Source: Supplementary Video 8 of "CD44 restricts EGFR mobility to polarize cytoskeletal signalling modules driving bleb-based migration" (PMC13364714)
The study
The authors confine A375M2 human metastatic melanoma cells to 3 µm height on a low-adhesive, PLL-g-PEG-coated surface, where cells form large elongated blebs ("leader blebs" if they last over 25 min), and ask how signalling and the cytoskeleton are organised along them.

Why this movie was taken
To compare actin and the receptor EGFR in blebs with and without jasplakinolide, a drug used here to interfere with actin treadmilling. Left: DMSO (control); right: jasplakinolide (100 nM in the paper). Cells co-express FusionRed-F-tractin (actin filaments) and EGFR-GFP (the receptor). Confocal fluorescence, inverted contrast: darker means more signal. The label reads Fusionred-F-tractin in the first frame and EGFR-GFP in the last, so the channels seem to play one after the other; the clock probably restarts between them (not confirmed). Printed times: 0 sec (first frame), 114 sec (last); frames about 6 s apart according to the methods. Scale bar 10 µm.

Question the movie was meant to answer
How do actin movement and the distribution of EGFR along the bleb compare between control and jasplakinolide-treated cells?

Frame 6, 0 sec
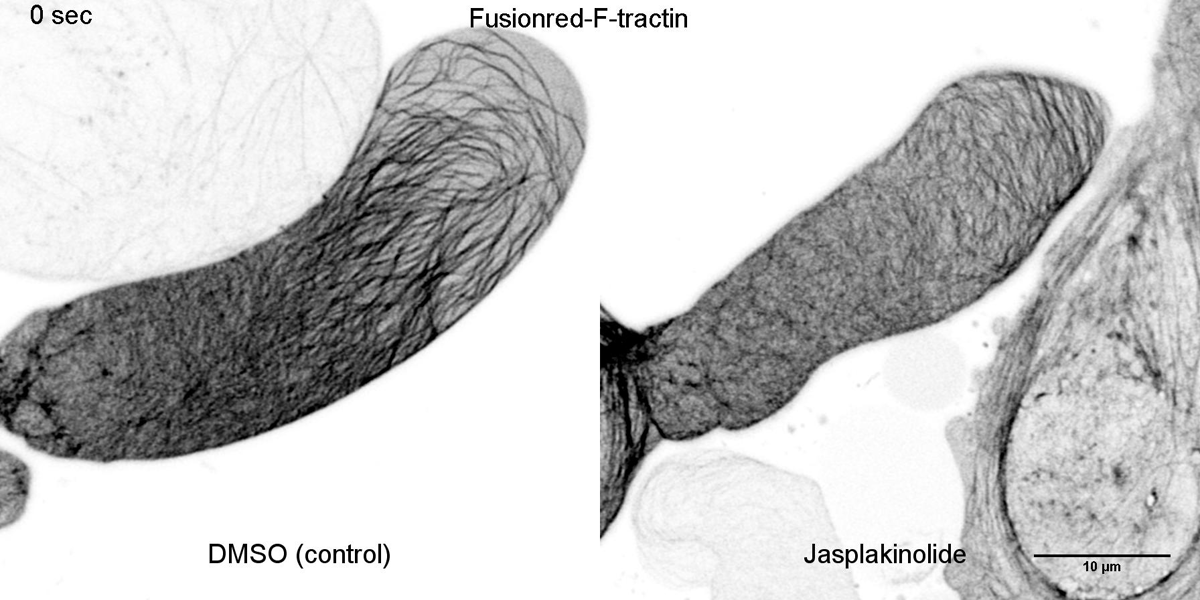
These melanoma cells, squeezed to 3 µm with almost nothing to grip, each push out a large bleb: pressure from the contractile cell body drives membrane outward, and an actin cortex assembles beneath it. In other work on such blebs, myosin pulls this cortex from tip to neck, where filaments disassemble and subunits are recycled. That flow can drive migration through friction and sweep membrane-linked proteins rearward. Jasplakinolide stabilises filaments and should starve this cycle of monomer; the experiment asks whether actin movement, and with it EGFR distribution along the bleb, then changes.

F-tractin shows that the control bleb is strongly polarised. Its tip has a smooth cap with few resolvable filaments, probably membrane where cortex is only starting to build; behind it, separate curved bundles crowd into a dense mesh toward the neck, as expected if flow compacts the network rearward. The treated bleb instead carries a fine, fairly even mesh nearly to its tip, where coarser bundles lie and no comparable bare cap is visible. This fits slowed turnover, though these are single cells and bleb age or expression could contribute. One frame cannot show flow, and EGFR is not yet displayed.

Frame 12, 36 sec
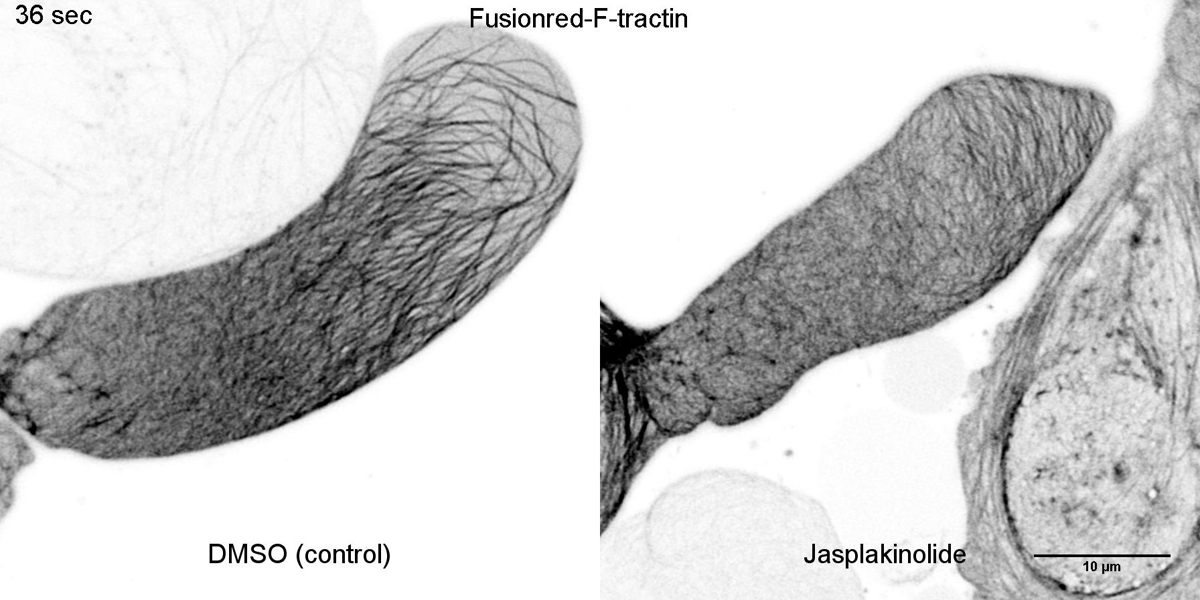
The control cortex is already flowing rearward as a whole, from just behind the tip to the neck, at about 5 to 6 µm/min, or some 3 µm in this interval. The bleb's outline barely moves, its tip receding by about half a micrometre, so actin turnover is not being turned into tip advance here. Myosin at the neck probably pulls the network. Straight bundles now cross the formerly smoother cap, so filaments are assembling or being gathered under the tip membrane as older ones leave. Toward the neck the mesh thins more than it does farther out, leaving pale gaps between dense clumps; general bleaching alone would not do that, so disassembly is likely. Beside the neck, a small actin-poor bulge appears by 12 sec, probably a secondary bleb that pressure pushed out before a cortex formed.

The jasplakinolide-treated cortex is not frozen either. Its whole mesh creeps toward the neck at about 1.6 µm/min, slower still near the neck, even while its tip tapers a few tenths of a micrometre the other way. That fits slowed, not abolished, treadmilling.

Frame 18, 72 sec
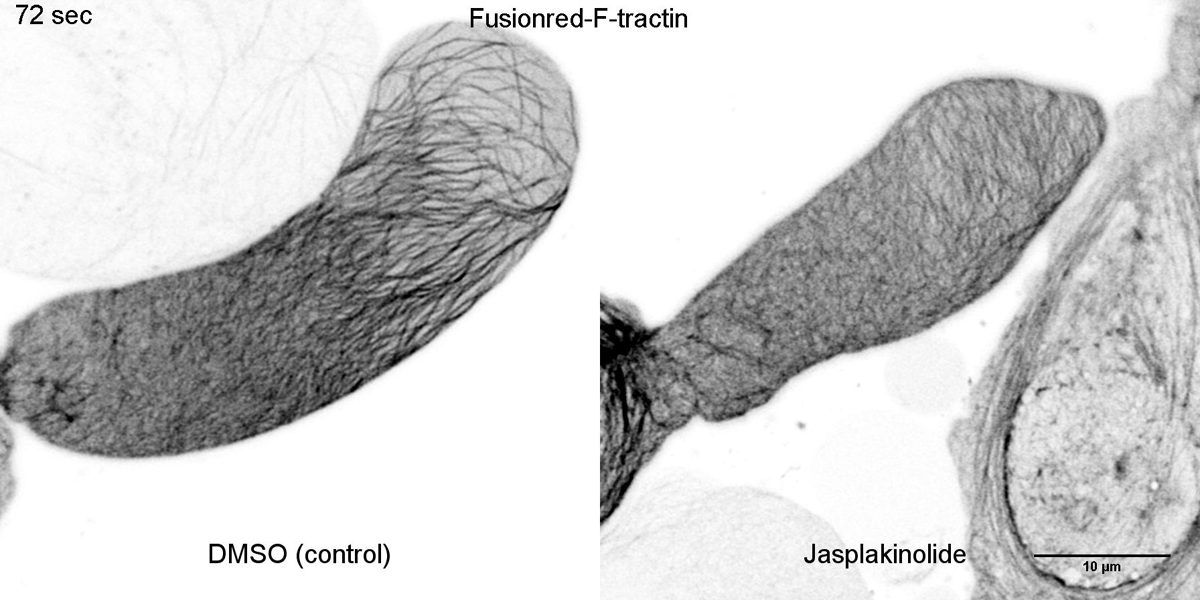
The control cortex keeps flowing toward the cell body at just under 6 µm/min along its whole length. Two actin clumps near the neck are carried along with it, covering about 3 to 4 µm in 36 s and drawing closer to the constriction. Myosin contraction pulling a connected network rearward probably drives this. Some of the clump motion could be the bleb itself, because its proximal shoulder also slides about a micrometre toward the body between 48 and 72 s. At the tip, a straight bundle slides rearward along the margin until about 54 s, then loses its identity, while thin curved bundles still span the pale cap. Assembly there seems to be replacing what flow removes, as treadmilling requires, though no new filament is resolved forming.

The jasplakinolide-treated tip blunts and pulls back by a little under 1 µm, and its coarse distal bundles become finer, so their earlier sharpening was transient. Its dense mesh still moves rearward together, at roughly 1.5 µm/min, about a quarter of the control pace. The drug has slowed the flow in this bleb without stopping it.

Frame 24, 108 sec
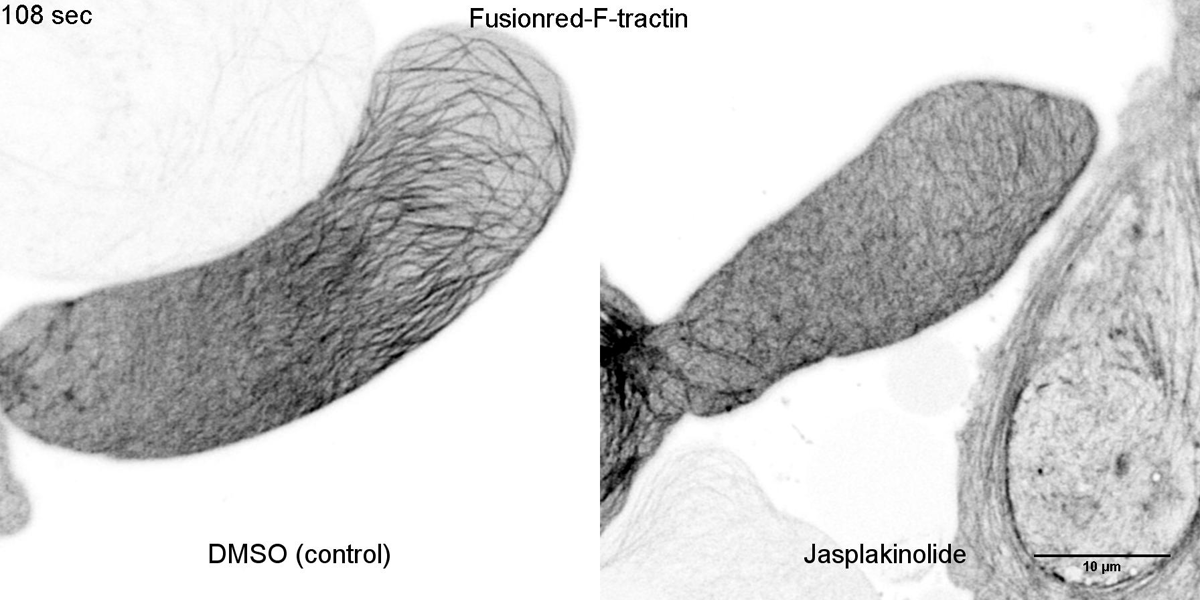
The control cortex flows rearward, and this interval separates that flow from movement of the bleb itself. Bundles converging at a node on the bleb's outer margin slide toward the neck by roughly 2 to 3 µm in 30 s, in step with the rest of the cortex at about 6 µm/min, while the nearby outline shifts only a few tenths of a micrometre; the node then loosens into separate strands. Myosin contraction farther back probably pulls on this connected network. Bundles reappear beneath the tip membrane, and a small star of filaments forms at the distal margin by 96 to 102 s, so the front is being restocked as material leaves. Near the neck the clumps shrink and fade, consistent with disassembly or passage out of the bleb. The secondary bulge there enlarges, still poor in actin.

The jasplakinolide-treated tip withdraws by another 0.8 µm or so while its mesh stays dense and even and continues to creep rearward at about 1.4 to 1.5 µm/min. In growth cones the same drug slows actin flow while the leading edge retracts, because contraction persists as front assembly fails (PMC3281045). That could explain this withdrawal too.

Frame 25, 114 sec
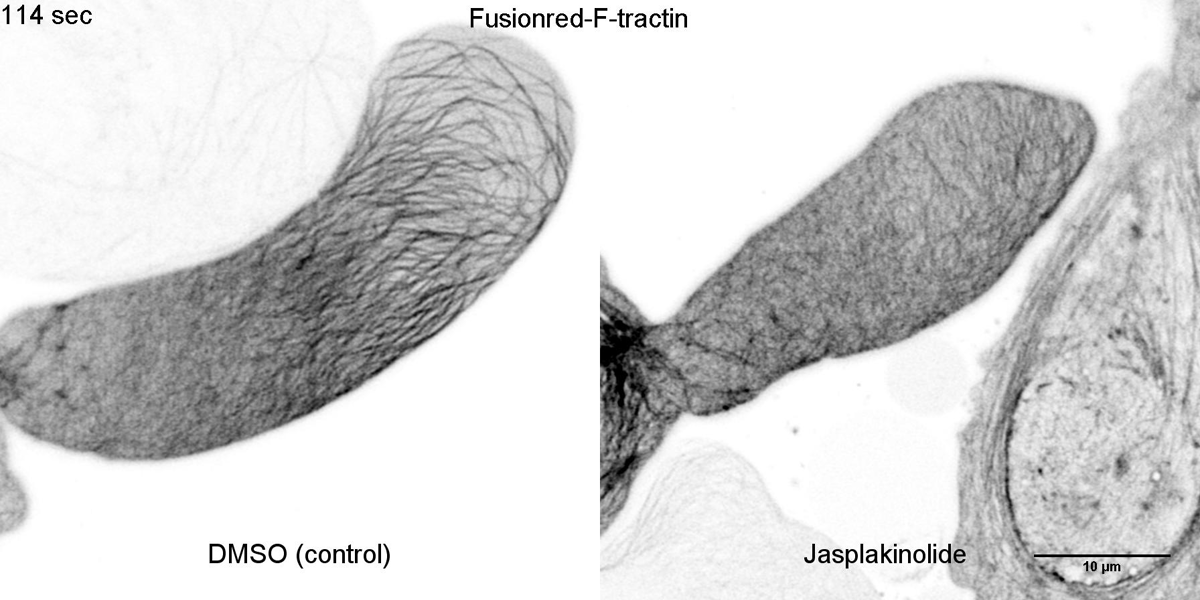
The control cortex keeps flowing rearward as a connected sheet. In a single 6 s step, a bent bundle in the distal network, a branched node midway down the bleb and a crossing beside the outer margin all slide toward the neck by roughly 0.6 to 0.7 µm, while the outline stays put. Separate landmarks moving together argue against local bundle reshuffling and fit tension spread through a crosslinked network, probably from myosin farther back. That is about 6 to 6.5 µm/min, hardly slower near the neck than near the tip. Sparse bundles merge into a mesh more than twice as dense by mid-bleb, so with so little slowing, filaments must be added along the way and not merely compacted. Nearer the neck the mesh thins again, which suggests net disassembly before it leaves the bleb.

The jasplakinolide-treated mesh moves the same way by only 0.1 to 0.2 µm in this step, least near its neck, consistent with a flow about a quarter as fast. Such a small shift in a fine, even mesh is easy to miss by eye. EGFR has still not been shown.

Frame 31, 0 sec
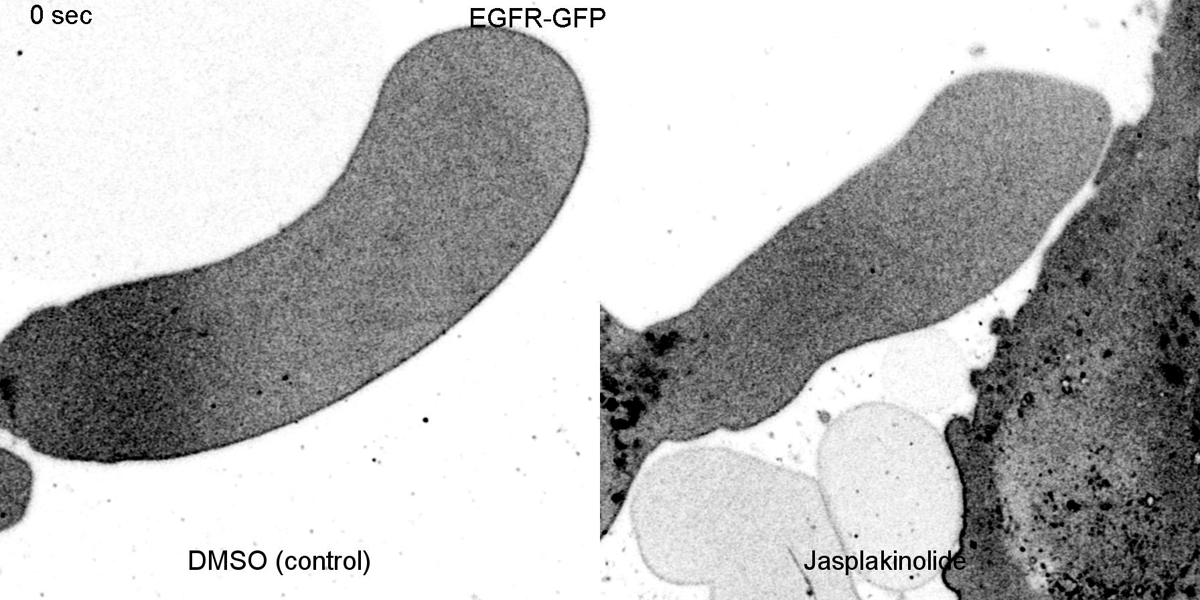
EGFR, now displayed, is concentrated toward the neck in both blebs, but more narrowly and abruptly in the control. There the receptor forms a broad crest centred about 10 µm from the neck, a little paler at the neck itself, and falls over about 5 µm to a fairly even level, slightly lower still in the tip cap. Its edge lies nearly a third of the way along the bleb. Rearward actin flow could drag receptors toward the neck while diffusion spreads them back. The step lies well behind the point where actin becomes dense, so EGFR does not simply copy filament density; restricted mobility at the base or extra folded membrane could sharpen it.

The jasplakinolide-treated bleb carries a broad plateau, highest about 14 µm from its neck, and then declines from mid-bleb all the way to the tip. This fits weaker sweeping by its slower cortex, but the drug has not abolished polarity, and these are single cells. Dark spots crowding its neck are probably endosomes.

The clock has restarted, and both blebs have the outlines they had at the start of the actin pass, so the same period is being replayed.

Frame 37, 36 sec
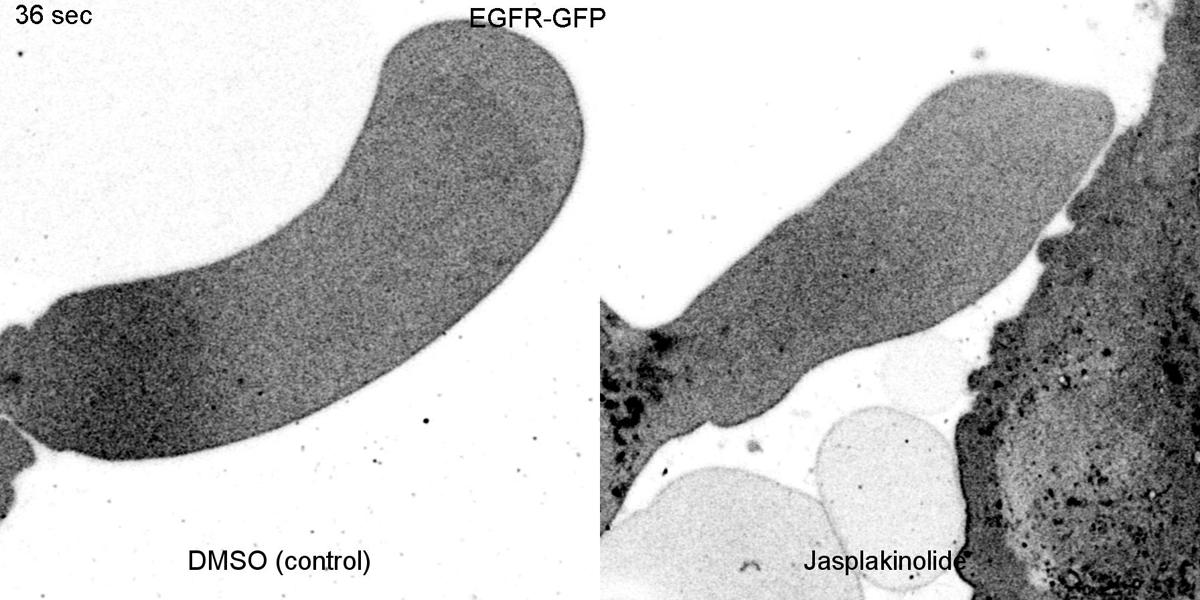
The control bleb holds its EGFR step almost in place while actin beneath it, as seen in the F-tractin pass, travels several micrometres. The receptor pattern is therefore not a patch riding rigidly on the cortex. A steady balance would explain it: flow drags receptors rearward, diffusion returns them, and perhaps a barrier sets the edge. One small EGFR spot just distal to the step does move toward the neck, step by step, over roughly 3 to 4 µm, near the actin pace. This may be a cluster or vesicle coupled to the flow. Two neighbouring spots stay fixed and may be stuck to the substrate.

The actin-poor secondary bulge emerging at the control neck carries EGFR, but less than the adjacent band, so membrane there need not be receptor-rich.

The jasplakinolide-treated bleb keeps its gradual gradient, highest from the proximal part to mid-bleb. The bulge's onset and the tapering treated tip repeat the actin pass, supporting a replay of the same period.

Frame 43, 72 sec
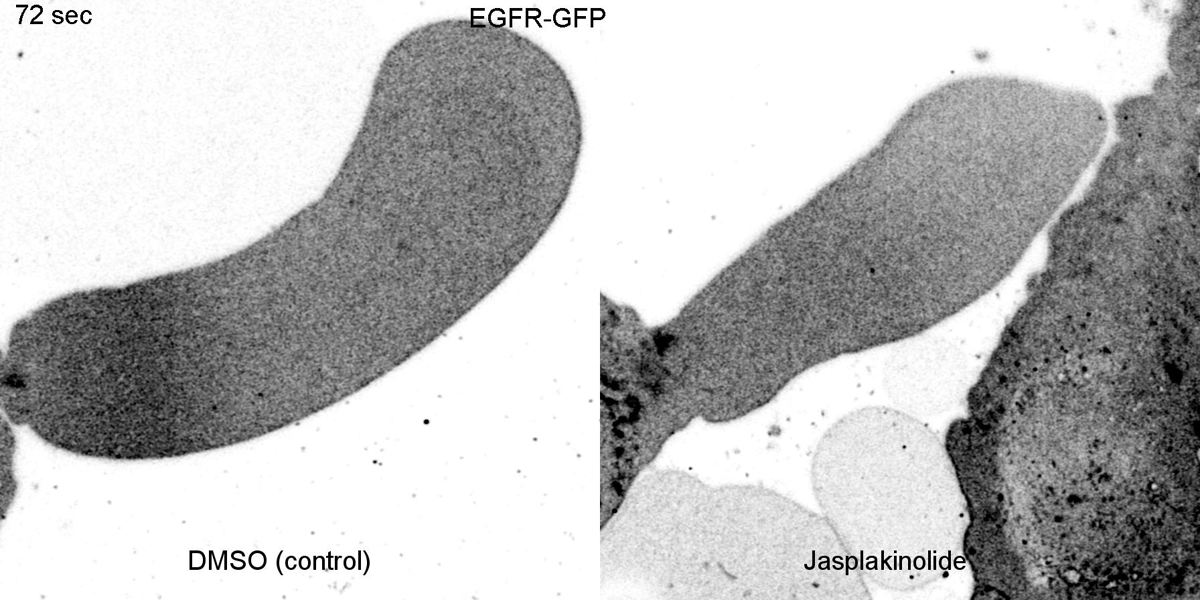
The control bleb keeps its EGFR step in place, within a few tenths of a micrometre, while actin would have travelled more than 3 µm along it. The step also does not follow the proximal shoulder, which slides about a micrometre toward the cell body between 48 and 72 s. The receptor edge is therefore neither carried on the cortex nor rigidly tied to the outline near the neck. A maintained balance of rearward drag and diffusive return, or a zone of restricted receptor mobility at the base, would fit. Both fixed EGFR spots remain beside the step while the cortex flows past, so they are probably held by the substrate.

The jasplakinolide-treated bleb keeps a more gradual gradient, with EGFR-rich membrane reaching about mid-bleb and a pale tip. A spot at mid-bleb stays put to within a fraction of a micrometre although the cortex there creeps rearward by about 1 µm in this interval, so it too is probably attached to the substrate.

The neighbouring cell smooths its marginal lobes and advances toward the treated tip as that tip withdraws. Crowding may therefore contribute to the withdrawal, which cannot be assigned to the drug alone.

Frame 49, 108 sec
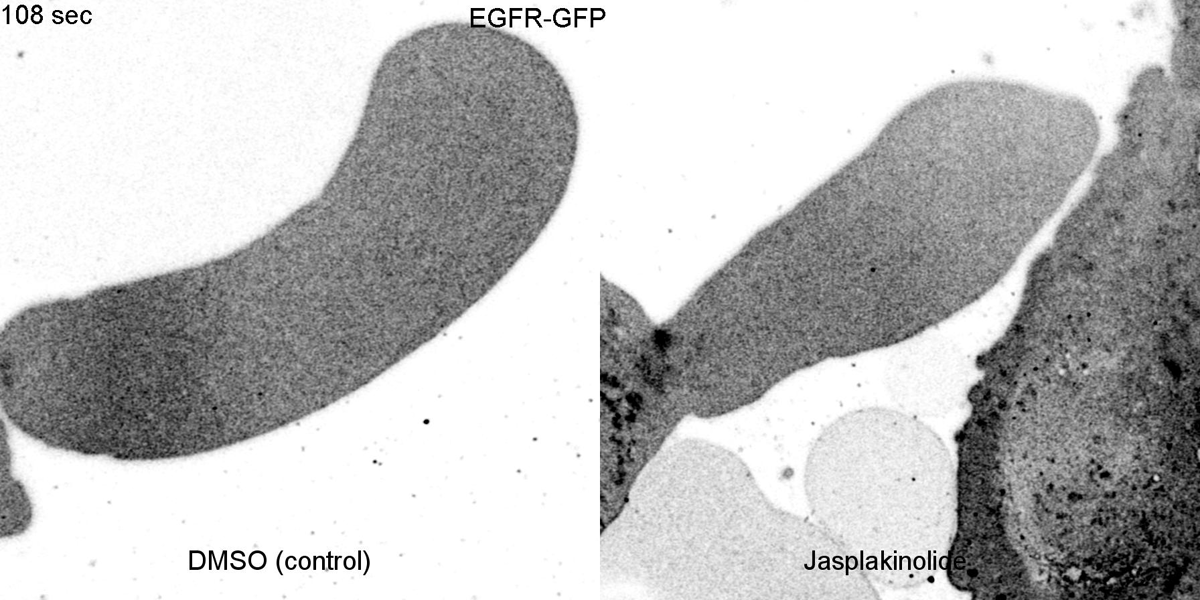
The control bleb's EGFR step still holds its position, within about 0.3 µm, and grows no broader, although the cortex flowed some 3.6 µm rearward over the same period in the actin pass. What changes is the amount behind it. The zone nearest the neck pales by about a tenth and the crest by slightly less, while the distal membrane hardly dims, so the contrast across the step continues to weaken. Uniform bleaching should dim the distal membrane in proportion. Receptor may be leaking forward, returning to the cell body or being internalised, or membrane folds near the neck may be opening. The edge alone does not distinguish these.

The jasplakinolide-treated bleb keeps its gradual gradient, and its neck zone also pales a little more than mid-bleb, so paling near the neck is not special to the control. Its mid-bleb spot stays put while spots within the pale bleb beside it jump about between frames, suggesting substrate tethering for the fixed one. The treated tip keeps withdrawing as the gap to the neighbour widens and small lobes reappear on the neighbour's margin, so crowding looks a weaker explanation than I suggested.

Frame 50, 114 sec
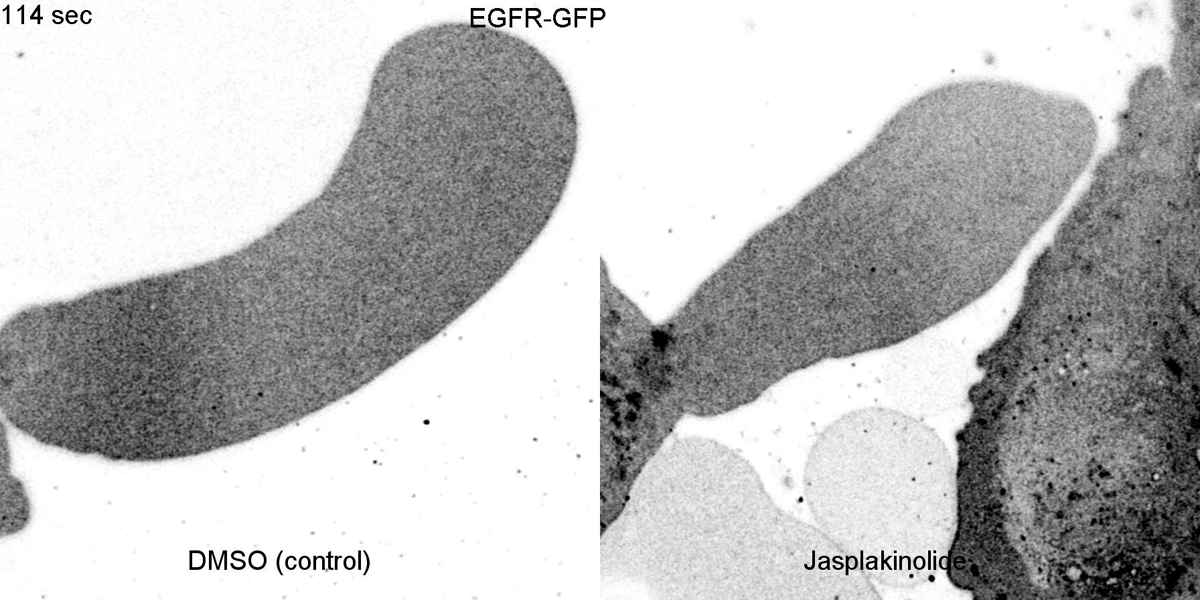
The control bleb's EGFR step has not moved, staying about 14 to 15 µm from the neck to within a few tenths of a micrometre, while a notch in the bleb margin shifts toward the body. A step that stands still above a cortex flowing about 11 µm in the same two minutes is a maintained feature and not a patch being towed. Its contrast, however, has dropped steadily: the proximal excess over the distal level is roughly 40 to 50% smaller than at the start of this pass. The distal level is almost unchanged, so bleaching alone does not explain it. Some receptor has probably left the proximal zone, or membrane there has flattened. The zone nearest the neck stays paler than the band, as it was from the start.

The jasplakinolide-treated bleb keeps its gradual gradient and fixed mid-bleb spot, and its contrast does not fall in the same way. Overall, the drug is associated with a broader EGFR gradient and a cortex flowing about a quarter as fast. That fits flow helping to confine the receptor, but one bleb per condition cannot establish it.

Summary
Confinement pressure probably holds these large blebs out, while myosin pulls their cortex toward the neck and actin assembly restocks the front. In the F-tractin pass, the control cortex flows rearward along its whole length from 0 to 114 s, at about 5 to 6.5 µm/min, while its outline moves much less and bundles reappear at the tip. Speed hardly changes along the bleb, yet the mesh is densest at mid-bleb and thins toward the neck, so filaments are probably added en route and removed near the neck. The jasplakinolide-treated bleb keeps a finer, more even mesh that also flows rearward, but at about 1.5 µm/min (1 near the neck), and its tip withdraws after 36 s.

The EGFR pass replays the same period. The control bleb concentrates receptor proximally behind a step that stays 14 to 15 µm from the neck throughout, while its contrast weakens steadily. The treated bleb keeps a plateau to about mid-bleb and then a gradual decline. A balance of rearward drag and diffusion, or restricted mobility at the base, could produce these profiles; this movie measured neither for the receptor.

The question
Largely, for these two blebs. Actin moves rearward in both, about four times faster in the control (F-tractin, 0 to 114 s). Control EGFR is concentrated near the neck with a fairly abrupt edge; with jasplakinolide it reaches farther and declines more gradually, though it remains biased away from the tip (EGFR, 0 to 114 s). The drug therefore goes with slower flow, as in growth cones (PMC3281045), and with a broader receptor profile. One bleb per condition, differing in shape and perhaps in age and expression, cannot show that flow causes the EGFR pattern.

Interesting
First, the control EGFR step stands still and lies well proximal to the sparse-to-dense actin transition, although the cortex beneath moves about 11 µm. The receptor is not towed as a patch. In companion movies of the same study, receptor bleached at the bleb base recovers less completely than at the tip within 29 s, and a stripe bleached across the base fills in without being swept rearward at actin speed, so restricted mobility at the base may matter as much as drag. In detached Dictyostelium, too, membrane components stay still while cortical actin flows (PMC12849310). Repeating the bleaching with jasplakinolide, beside a neutral membrane marker, would separate these.

Second, the control's proximal EGFR excess falls by roughly 40 to 50% while the distal level holds, and the zone nearest the neck pales in both blebs. Receptor could be moving forward, escaping into the cell body or being internalised, or membrane folds could be opening. The paling is clear, its cause unknown; photoactivated EGFR and a membrane dye would help.

Third, one small control EGFR spot moved rearward about 3.3 µm in 36 s, the actin pace, while other spots stayed put. Some receptor clusters or vesicles may couple to the cortex, with fixed ones attached to the substrate. One spot is weak evidence; simultaneous two-colour TIRF, with an endosome marker, would test it.

